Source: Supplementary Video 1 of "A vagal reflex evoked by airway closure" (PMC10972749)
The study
The authors ask how sensory neurons of the vagus nerve detect mechanical changes in the airways of the mouse, combining imaging, genetics and breathing measurements.

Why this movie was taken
It shows live calcium imaging of a vagal ganglion in a urethane-anaesthetised adult mouse, with the connection to the lungs kept intact, while airway stimuli are given. The stimuli in these experiments include chest compression with an inflatable cuff, lung inflation and nebulised methacholine (a bronchoconstrictor); which are given in this clip, when and in what order is not stated. The mice are probably Vglut2-ires-cre;lsl-SALSA, in which all vagal sensory neurons express GCaMP6f fused to tdTomato; GCaMP6f brightens when calcium rises. Single panel, pseudocolour, apparently dark blue (low) to red/yellow (high). Two-photon or confocal, not specified for this clip. Printed clock 00:00 to 02:59, read as min:s, 360 frames, so about 0.5 s per frame. Scale bar length not stated for the movie.

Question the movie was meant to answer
Do individual vagal neurons change their calcium signal during airway stimuli, and if so which cells and when?

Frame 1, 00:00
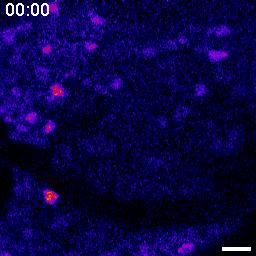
The vagal ganglion holds the cell bodies of sensory neurons whose peripheral axons run to the airways, lungs, heart and gut, and whose central axons enter the brainstem. From other work, airway stretch or compression opens mechanically gated channels such as PIEZO2 in some endings. The resulting spikes travel up the vagus and can invade the soma, where voltage-gated channels admit calcium. GCaMP6f therefore reports, at the cell body, events that began in the lung, smoothing spike trains into transients lasting from a fraction of a second to seconds. Because probably every sensory neuron here carries the sensor, whatever organ it serves, only a minority would be expected to answer an airway stimulus.

At the start, most of the ganglion is quiet: many somata barely rise above background, including the sparse group in the close-up, while a few scattered cells are much brighter. These could be firing tonically, perhaps with breathing or heartbeat, but higher resting calcium, stronger sensor expression or a stressed cell would look the same in one frame. The darker bands between cell groups are probably axon bundles or tissue outside the focal plane. This frame is the baseline; a response would be a soma brightening in time with a stimulus.

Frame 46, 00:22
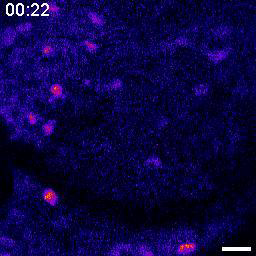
Individual vagal neurons fire brief, separate calcium transients while most of the ganglion stays quiet. By 00:04 a soma near the ganglion's lower edge is bright, and a ring-shaped one lights up faintly in the sparse middle region. Another, across from it, stays raised through 00:07 and then fades. At 00:11 a large, previously invisible soma flares between two steady neighbours and is dark again by 00:15. Those neighbours barely change, so a focus shift is unlikely; a short spike burst, with calcium then pumped out or buffered, fits better. Its dimmer centre fits a sensor largely kept out of the nucleus.

The cells light up at different times, so this is probably spontaneous or organ-specific firing rather than one shared airway stimulus, though a weak stimulus cannot be excluded. The persistently bright somata hold nearly steady, making high resting calcium, strong expression or stress likelier than bursting; tonic firing remains possible.

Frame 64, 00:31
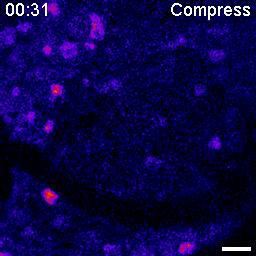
A small set of vagal neurons fires as the chest is compressed, the first sign here of a shared response to a stimulus. Through 00:28 the ganglion stays close to baseline. The "Compress" label appears at 00:29, and a soma at the far side of the sparse region rises with it to a peak at 00:30. It is the cell that stayed raised to 00:07, so it also fires without a labelled squeeze. By 00:31, about 1.5 seconds after the label, two large somata in the dense cell group have joined it. The round one, between two steady cells, is the soma that flared at 00:11; the other had been quiet.

The squeeze probably deforms the airways and opens mechanically gated channels in their endings. Spikes should reach the ganglion in well under a second, so the staggered onsets more likely reflect the cuff's pressure ramp, different thresholds or gradual calcium build-up.

Most neighbours, including the persistently bright somata, hold steady, which argues against tissue movement as the whole explanation. Compression also disturbs the heart and great vessels, so these cells are not yet proven airway sensors, and two of the three had fired before, so coincidence cannot be excluded.

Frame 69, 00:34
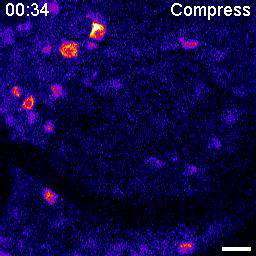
Compression is now recruiting more vagal neurons, and several already responding are loading further with calcium. In the dense group, one of the early responders climbs steeply from 00:32 and is among the brightest cells by 00:34, while its large round neighbour rises more slowly. A small soma nearby peaks around 00:32–00:33 and then eases. A ring-shaped cell beside it flares only at 00:33–00:34, and an elongated soma in the sparse region builds steadily.

Rises lasting seconds suggest continued spiking, because GCaMP6f would otherwise begin to fall soon after a single burst. The spread of onsets probably reflects endings with different thresholds, adaptation rates or positions in lungs that are being squeezed smaller.

The early responder at the far side of the sparse region fades with the label still on, which could be rapid adaptation, coincidental firing or a small focus shift. The persistently bright somata do not brighten together, so general movement cannot easily explain the selective rises.

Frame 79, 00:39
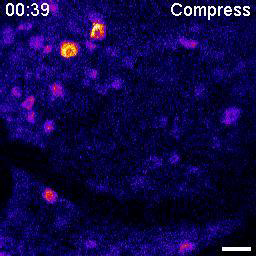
The responding neurons are now splitting by how long they keep firing under compression. In the dense group, the large round soma keeps loading calcium from 00:34 to 00:39, and its nucleus stands out as a dimmer centre. The steep early responder stays very bright, easing only slightly. A small soma in the lower sparse region, recruited around 00:33, is still climbing at 00:39. Holding or raising calcium for seconds probably needs continued spiking, as expected of slowly adapting endings.

Other cells drop out with the label still on. The ring-shaped cell peaks around 00:35 and is much dimmer by 00:37, its small neighbour fades too, and the elongated soma that had been building eases around 00:38. Two sparse-region somata rise weakly around 00:35, then sink by 00:39. Rapid adaptation fits, but cuff pressure is not shown, so falling force remains possible.

A large soma at the edge of the sparse region brightens at 00:39 after an earlier, weaker rise. That could be a delayed response, perhaps to altered breathing or circulation, or unrelated firing.

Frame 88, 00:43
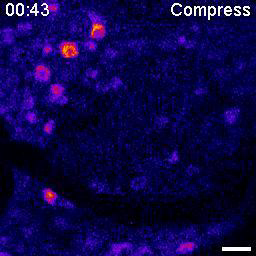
The sustained responders are beginning to lose calcium although the "Compress" label is still on. The steep early responder sinks gradually from 00:39. The large round soma holds near its peak until about 00:42, then drops noticeably by 00:43, while the steadily bright somata change little. Calcium entry has therefore probably fallen below clearance as spiking slows, through ending adaptation or easing cuff force. Both cells remain well above baseline, as does the small lower sparse-region soma, so they still fit slowly adapting endings. The elongated soma across the sparse region holds a lower plateau until about 00:40, then fades.

One far-side soma does the opposite. Moderately bright before the squeeze, it has dimmed since about 00:33 and is at roughly half its earlier level by 00:43. A stretch ending unloaded as the lungs shrink would lose tonic firing this way, but a faint profile beside it dims too, so a local focus shift could contribute.

Other neurons join late. A ring-shaped soma near the lower edge lights up at 00:40 and weakens by 00:42. In the dense group, one soma rises weakly at 00:42, and another appears abruptly at 00:43, its dim nucleus visible. Onsets more than ten seconds into compression fit secondary changes in breathing or circulation, or spontaneous bursts, better than the initial squeeze.

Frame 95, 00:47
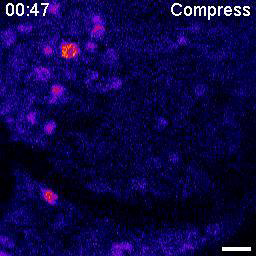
The sustained response is breaking up while the "Compress" label stays on. One of the two strongest neurons in the dense group, the one nearer the ganglion's margin, stays bright until about 00:45 and is much weaker by 00:47. Its large round neighbour dips around 00:46 but remains well above most cells, which probably means its ending is still firing.

The soma that had just appeared at 00:43 gives a clear, brief transient. Calcium rises to a peak at 00:44, with the ring of cytoplasm around its nucleus bright, then falls from 00:45 and is nearly back to background by 00:47. This suggests a short spike burst followed by clearance. Its late onset still leaves a secondary reflex or spontaneous firing possible.

Between 00:45 and 00:46, a lower-edge soma and a small cell beside a steadily bright neuron also dim abruptly. Such near-simultaneous losses could include a slight focus shift, so not every fall can be read as adaptation.

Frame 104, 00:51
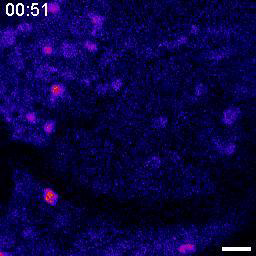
The strongest compression responder switches off once the squeeze ends, which ties its sustained firing more closely to the stimulus. The "Compress" label disappears between 00:47 and 00:48. The large round soma is still bright early in 00:48, then dims to half within about 2.5 seconds and is close to its neighbours' level by 00:51. This decay fits spiking that stops or drops sharply on release, with calcium then cleared and GCaMP6f unloading. Its partner nearer the ganglion's margin, already falling, fades further, and the small sustained soma in the lower sparse region is lost too. The persistently bright somata hold, so bleaching or a general loss of focus cannot easily explain this. The far-side soma that dimmed during the squeeze begins to recover, as a stretch ending would if the lungs refill.

Other neurons now brighten. An elongated soma at the lower edge rises from about 00:49, and two somata at the far side of the sparse region emerge around 00:51, one small and one large; the large one also brightened late in compression. They may be sensing lung re-expansion or recovering breathing and circulation, but the delay of seconds leaves spontaneous firing possible, and the adjacent pair could reflect a local focus shift.

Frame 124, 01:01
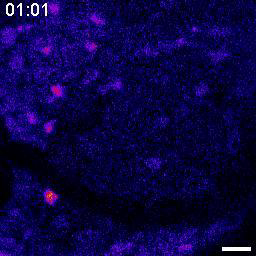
Vagal neurons keep firing in separate episodes after release, with no stimulus label in view, while the strong compression responders stay near background. That continued silence supports their link to the squeeze.

A soma in the lower sparse region gives the clearest transient. It brightens from about 00:53, forms a cytoplasmic ring around a dark nucleus at 00:55–00:56, then fades and is weak by 01:01. Several seconds at peak probably mean repeated spiking rather than one burst. At the lower edge, the elongated soma peaks around 00:55 and dims as a neighbour lights up at 00:56; that neighbour declines by 01:01.

The far-side pair noted at 00:51 now separates: the smaller soma fades by 00:55, while the larger peaks near 00:53, stays raised to 00:58 and is lost by 01:00. This weakens a shared focus shift as the cause of their appearance, though the final loss could include one. Staggered timing fits spontaneous or organ-specific firing, but delayed effects of release on breathing or circulation remain possible.

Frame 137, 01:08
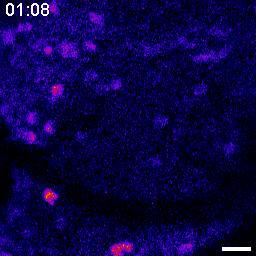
Vagal neurons continue to fire in separate episodes with no stimulus label in view, and the strongest comes from the lower edge. Calcium starts rising there around 01:02, is high by 01:05 and stays high at 01:08. Such a plateau probably needs repeated spiking. The curved signal could be cytoplasm around one dim nucleus or two touching somata; if two, they could share an input or simply coincide.

In the dense group, the large round soma between two steady cells emerges faintly at 01:06, is clear by 01:07 and has eased slightly by 01:08. This is the cell that flared at 00:11 and then became one of the two strongest compression responders. It therefore also fires without a labelled squeeze, though here it brightens by only about a fifth as much on the display scale. A deep spontaneous breath could excite the same ending, but breathing is not shown, so spontaneous firing or another input is equally possible. Another soma at that group's margin appears abruptly at 01:08, too late here to tell a transient from a small focus shift.

These staggered onsets, about 15–20 seconds after release, weaken a direct mechanical effect of the squeeze, though slower changes in breathing or circulation remain possible.

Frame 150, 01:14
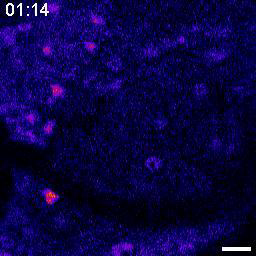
The neurons that were active after release are now clearing calcium, and no stimulus label is in view. The strong lower-edge signal holds until about 01:09, falls by 01:11, rises weakly again around 01:13 and is low by 01:14. Both parts of its curved outline dim together, which fits one cell, or two that stopped firing together. In the dense group, the large round compression responder fades from 01:09 and is almost back to background by 01:11, a transient of about five seconds, so probably a short run of spikes. Its partner nearer the margin, the other strong compression responder, stays near background, so the two do not always fire together. The soma at the dense group's margin stays raised from 01:08 to 01:13, with a dip around 01:11, and then declines, favouring repeated firing over the focus shift left open earlier.

A soma in the lower sparse region flickers faintly from 01:09 and shows a clear cytoplasmic ring around a dark nucleus at 01:14. Because several nearby somata appear, dim or change outline in that same frame, a slight focus shift could explain the ring as well as new firing.

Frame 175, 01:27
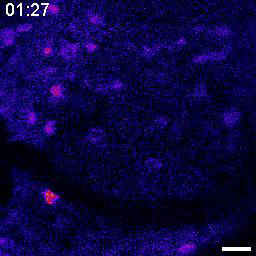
One vagal neuron in the dense group fires a slow calcium episode while no stimulus label is in view. A soma touching a steadily bright cell rises between 01:14 and 01:16, stays clear to about 01:21, then shrinks back toward background by 01:25–01:27. Its steady neighbour barely changes, so a real transient is likelier than movement. Lasting longer than a single brief burst should, it probably reflects repeated spiking that tapers off, perhaps from another organ's sensory ending.

The lower-edge cell finishes clearing its calcium by 01:16. The sparse-region ring dims but stays faintly visible to 01:27, so focus alone is a less likely explanation for its appearance at 01:14.

At 01:27 several somata emerge together: a large one at the far side of the sparse region, a ring-shaped one near the dense group, and another within that group that had shown faintly at 01:18. A shared input is possible, but a nearby elongated profile changes outline in that same frame, so a slight tissue shift could contribute.

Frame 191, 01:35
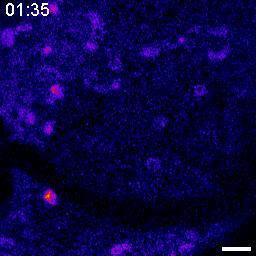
Several vagal neurons complete brief calcium episodes with no stimulus label in view. In the dense group, the large round soma between two steady cells peaks at 01:28–01:29, fades by 01:31 and is lost by 01:32, while its neighbours change little. It is the cell that flared at 00:11 and 01:07 and answered compression strongly. Its small, brief unlabelled bursts show that this neuron has some other drive, such as larger breaths, another organ input or intrinsic firing, besides any direct squeeze.

The large far-side soma peaks at a similar time but fades more slowly, and the ring-shaped cell near the dense group is already lost by about 01:29. Their different decays weaken the shared tissue shift suggested at 01:27, though a common input remains possible. At the lower edge, the soma that fired strongly at 01:05 lights up again at 01:32, is strongest near 01:33 and stays raised at 01:35, probably through repeated spiking.

At 01:35 a far-side soma shows a clear cytoplasmic ring around its nucleus. A nearby elongated profile changes outline too, so a small focus shift could contribute.

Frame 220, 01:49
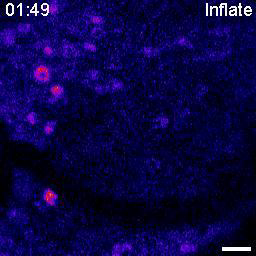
One large vagal neuron in the dense group fires as the "Inflate" label appears. It is almost invisible through 01:47, but at 01:49 its cytoplasm forms a bright ring around a dim nucleus. The steadily bright cell just below it barely changes, so movement or a general gain in focus is unlikely. Lung stretch may open mechanically gated channels at its ending, and the resulting spikes then let calcium into the soma.

This is the soma that gave a brief transient at 00:43–00:47, late in compression, and it had been quiet since. Firing at the first moment of inflation could mark an ending that answers rapid change in lung volume. Its earlier burst came about 14 seconds into the squeeze, however, so a burst that merely coincides with inflation remains possible. Most neurons have not yet responded.

Before inflation, the ring-shaped somata at the far side and in the lower sparse region fade by about 01:40. The lower-edge signal disappears and returns, most clearly at 01:42, perhaps through repeated firing or focus shifts.

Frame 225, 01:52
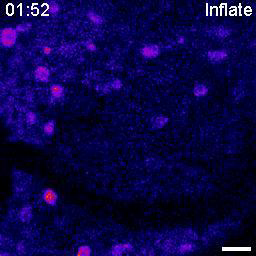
Lung inflation is now recruiting a group of vagal neurons, much stronger evidence for a shared response than the single flare at 01:49. Within about one second, at 01:51–01:52 and roughly two seconds after the label, several sparse-region somata, a large soma at the margin of the dense group and another at the lower edge all begin to load calcium. Stretch of the expanding lung probably drives these endings. Such close onsets fit a common trigger, perhaps airway pressure crossing similar thresholds, more than the drawn-out recruitment seen as compression began.

The steadily bright somata change little, so a general focus change is unlikely, although a local shift could contribute to the abrupt lower-edge appearance.

The cell that flared first peaks around 01:50 and is fading by 01:51–01:52, as the others start and with the "Inflate" label still on. Rapid adaptation would do this, but the short time course resembles its transient at 00:43–00:47, so it may simply fire brief bursts, and coincidence remains a strong alternative.

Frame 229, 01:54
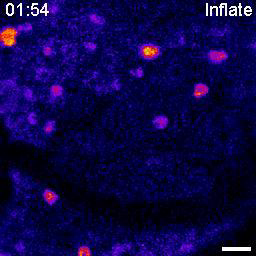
Lung inflation is now driving sustained firing in the recruited neurons, and each one loads calcium at its own rate. The soma at the margin of the dense group and the uppermost strong responder in the sparse region climb steeply from 01:52 to 01:53, become the brightest cells in view, and then begin to level off. Two far-side somata rise more steadily, and the one lower in the sparse region gains only weakly. This parallel build-up fits slowly adapting stretch endings, with differences in rate probably reflecting firing frequency, threshold, or calcium and sensor levels.

A small soma near the brightest sparse-region cell emerges faintly late in 01:52 and is clearer by 01:54, perhaps a higher-threshold ending. The lower-edge cell stays bright, making the local shift suspected earlier less likely.

The cell that flared first is nearly back to background while the others climb, so its brief burst stands apart from the sustained response. The steadily bright somata hold or dim slightly, arguing against a general focus gain.

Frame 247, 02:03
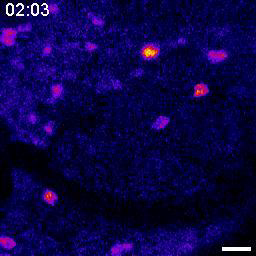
The recruited neurons sustain their response throughout lung inflation, then begin to separate as the "Inflate" label disappears between 02:01 and 02:03. The soma at the margin of the dense group stays near its peak from about 01:57 to 02:00, eases at 02:01 and is much dimmer by 02:03. The strongest sparse-region soma peaks around 01:58–02:00 and is still very bright at 02:03; the upper far-side soma has dimmed, while its lower neighbour changes little. Plateaus lasting seconds probably require continued spiking, strengthening the case for slowly adapting stretch endings. The uneven decline may reflect different calcium clearance or firing that outlasts release in some cells.

The lower-edge cell drops out by 01:58 with the label still on. Adaptation could explain this, but it lies at the field's border, so a slight displacement could too. Two other lower-edge somata are clear at 02:03, perhaps responding to deflation or firing spontaneously. The steadily bright cells hold, so general defocus is unlikely.

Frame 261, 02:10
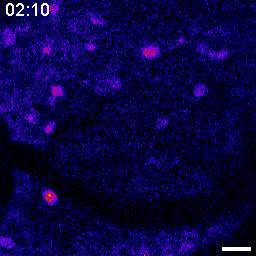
The neurons recruited by inflation clear their calcium once the stretch is over, each at its own rate, which ties their response more firmly to the stimulus. The soma at the dense group's margin is fastest, losing half its remaining signal about a second after the label goes. The upper far-side soma and the weaker lower sparse-region cell take two to three seconds, the lower far-side soma about four. The strongest sparse-region soma stays near its peak to about 02:04, needs about five seconds, and is still well above background at 02:10. The persistently bright somata hold, so bleaching or defocus cannot explain this.

The quickest declines match those after compression. GCaMP6f alone should unload faster than the slow ones, so in those cells spiking probably tapers as the lungs deflate, or large calcium loads take longer to pump out.

The small soma near the strongest responder returns to background by about 02:08, so its whole time course follows inflation and fits a stretch ending. At the lower edge a neighbouring soma flares briefly at 02:05, and the nearer-centre soma fades. The one at the border, which rose as inflation ended, fades slowly and is still raised at 02:10, so a deflation response is possible but unproven.

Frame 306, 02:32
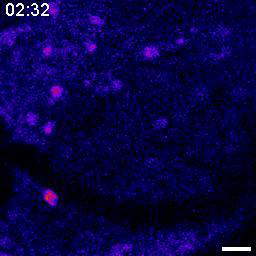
Most of the ganglion is now settling back to rest, with no stimulus label visible in the frames. The lower far-side soma, recruited by inflation, is faint by 02:14 and essentially lost by 02:17. The strongest sparse-region responder dims gradually, then stays visible as a modest signal from about 02:21 to 02:32, brighter than just before inflation. Its ending may still fire slowly, or a large calcium load may be clearing slowly. The lower sparse-region cell also keeps a faint outline. The lower-edge border soma that rose as inflation ended fades slowly, until about 02:23.

In the dense group, a large soma beside a steady bright cell lights up at 02:14 and has lost about two thirds of its rise by 02:17, while its neighbour holds. This cell had stayed dark through both compression and inflation. Its single transient, about twelve seconds after inflation ended, therefore fits spontaneous firing or another organ's input better than a response to either stimulus. A nearer-centre lower-edge soma is visible around 02:14 and again at 02:32, but displacement at the field border could contribute.

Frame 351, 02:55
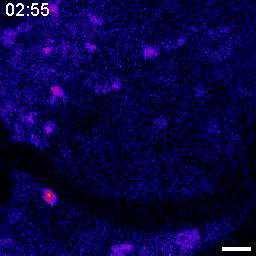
With no stimulus label in view, individual vagal neurons still fire while most inflation responders stay near rest. In the dense group, a large soma just above a steadily bright cell is loaded with calcium at 02:36. It forms a clear cytoplasmic ring around its nucleus at 02:40 and is gone by 02:44, while its neighbour holds. It is the cell that fired briefly at 00:43, late in compression, and at 01:49, as inflation began. A third, unlabelled episode, longer than the others, means it does not need either stimulus, so its earlier timing could have been coincidence. Several seconds at this level probably mean repeated spiking.

The large round compression responder between two steady cells also rises weakly at 02:36, is lost by 02:40 and flickers again at 02:42. Such small unlabelled rises, also seen at 00:11, 01:07 and 01:28, have no fixed interval, which argues against a regular rhythm.

The strongest inflation responder keeps its modest signal, still above its level just before inflation, so slow firing or incomplete calcium clearance remains possible. At 02:55 a large lower-edge soma emerges as a ring, possibly a new transient, though displacement at the field border remains possible.

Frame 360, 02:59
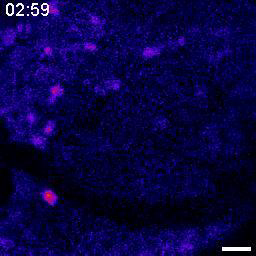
A neuron at the margin of the dense group begins one last calcium episode with no stimulus label in view. Only a faint trace marks it at 02:55, and little shows through 02:58. At 02:59 its soma lights up abruptly, then eases in the final frame. A short spike burst fits, since the steady cells beside it barely change, but the clip ends too early to exclude a small local shift.

The large lower-edge soma dims from 02:56 and is nearly lost by 02:58. That fits calcium clearance after a transient, but its neighbour at the border fades too, so displacement remains possible. The strongest inflation responder keeps its modest signal, still brighter than just before inflation, so it may not have fully returned to rest.

Across the movie, compression and inflation each recruited a minority of vagal neurons, with sustained signals that declined around release, against a background of unlabelled firing that included one of the strongest compression responders. One trial of each supports mechanical sensitivity, but cannot show whether each cell senses the airway directly.

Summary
Vagal sensory neurons carry spikes from organ endings toward the brainstem, and calcium entering their somata lets GCaMP6f report that firing. Most of the ganglion stays quiet from 00:00, with a few steadily bright somata and scattered brief transients. During "Compress" (about 00:29–00:47), at least eight somata in the dense group and sparse region begin loading calcium 1.5–4 seconds after the label. Two dense-group cells are strongest and last many seconds, some fade early and others join late; by 00:51 the round strong cell is near its neighbours' level. Separate unlabelled episodes continue.

During "Inflate" (about 01:49–02:02), a different set, mostly in the sparse region and at the dense group's margin, starts within about a second at 01:51–01:52, plateaus, then clears with half-times of about one to five seconds. By 02:59 most of the ganglion is back near rest. The probable mechanism is mechanically gated channels opening in airway endings; from other work, vagal responses to airway stretch require PIEZO2, but PIEZO2 neurons also include arterial baroreceptors [PMC6893869]. Sustained signals fit slowly adapting endings, although the movie shows neither channels nor endings.

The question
The movie answers this partly. Individual neurons clearly change calcium during both labelled stimuli: two dense-group somata are strong at 00:43, and six other somata are raised at 01:54, plus one at the lower border. Apart from a small unlabelled burst in one compression cell, these are dim or modest at 01:07–01:14, while steadily bright cells change little, so the responses are selective. Their falls around release (00:48–00:51 and 02:01–02:10) strengthen the timing. The movie cannot prove that each cell senses the airway directly, because each stimulus appears once, unlabelled firing continues, and compression and inflation can affect circulation. No methacholine label was seen.

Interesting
1. Compression and inflation recruit largely non-overlapping neurons (00:35–00:43 versus 01:54); one small dense-group compression cell rises only faintly during inflation. One far-side inflation responder also falls to about half its brightness during the squeeze and partly recovers by 01:00, perhaps because squeezing unloads a stretch ending. I am confident of the separation, but less of the dimming, since a faint profile beside it dims too. Repeated, order-swapped trials with tdTomato-normalised traces and airway pressure would test both.

2. The large round compression responder also fires small bursts without a label, at 00:11, 01:07, 01:28 and 02:36, at irregular intervals. A nearby soma fires at 00:43, 01:49 and 02:36, twice under a label and once not. Larger breaths, another organ's input or intrinsic firing could explain both. I am confident of the cell identities, but not of the cause. Simultaneous breathing and heart recordings, then selective branch block, would distinguish these.

3. The strongest inflation responder is still brighter at 02:59 than at 00:00, 01:14 or just before inflation. Inflation may leave lasting firing, slow calcium clearance or altered lung volume. Confidence is low, because focus drift could contribute. Graded inflations with tdTomato correction and simultaneous single-fibre recording would test this.

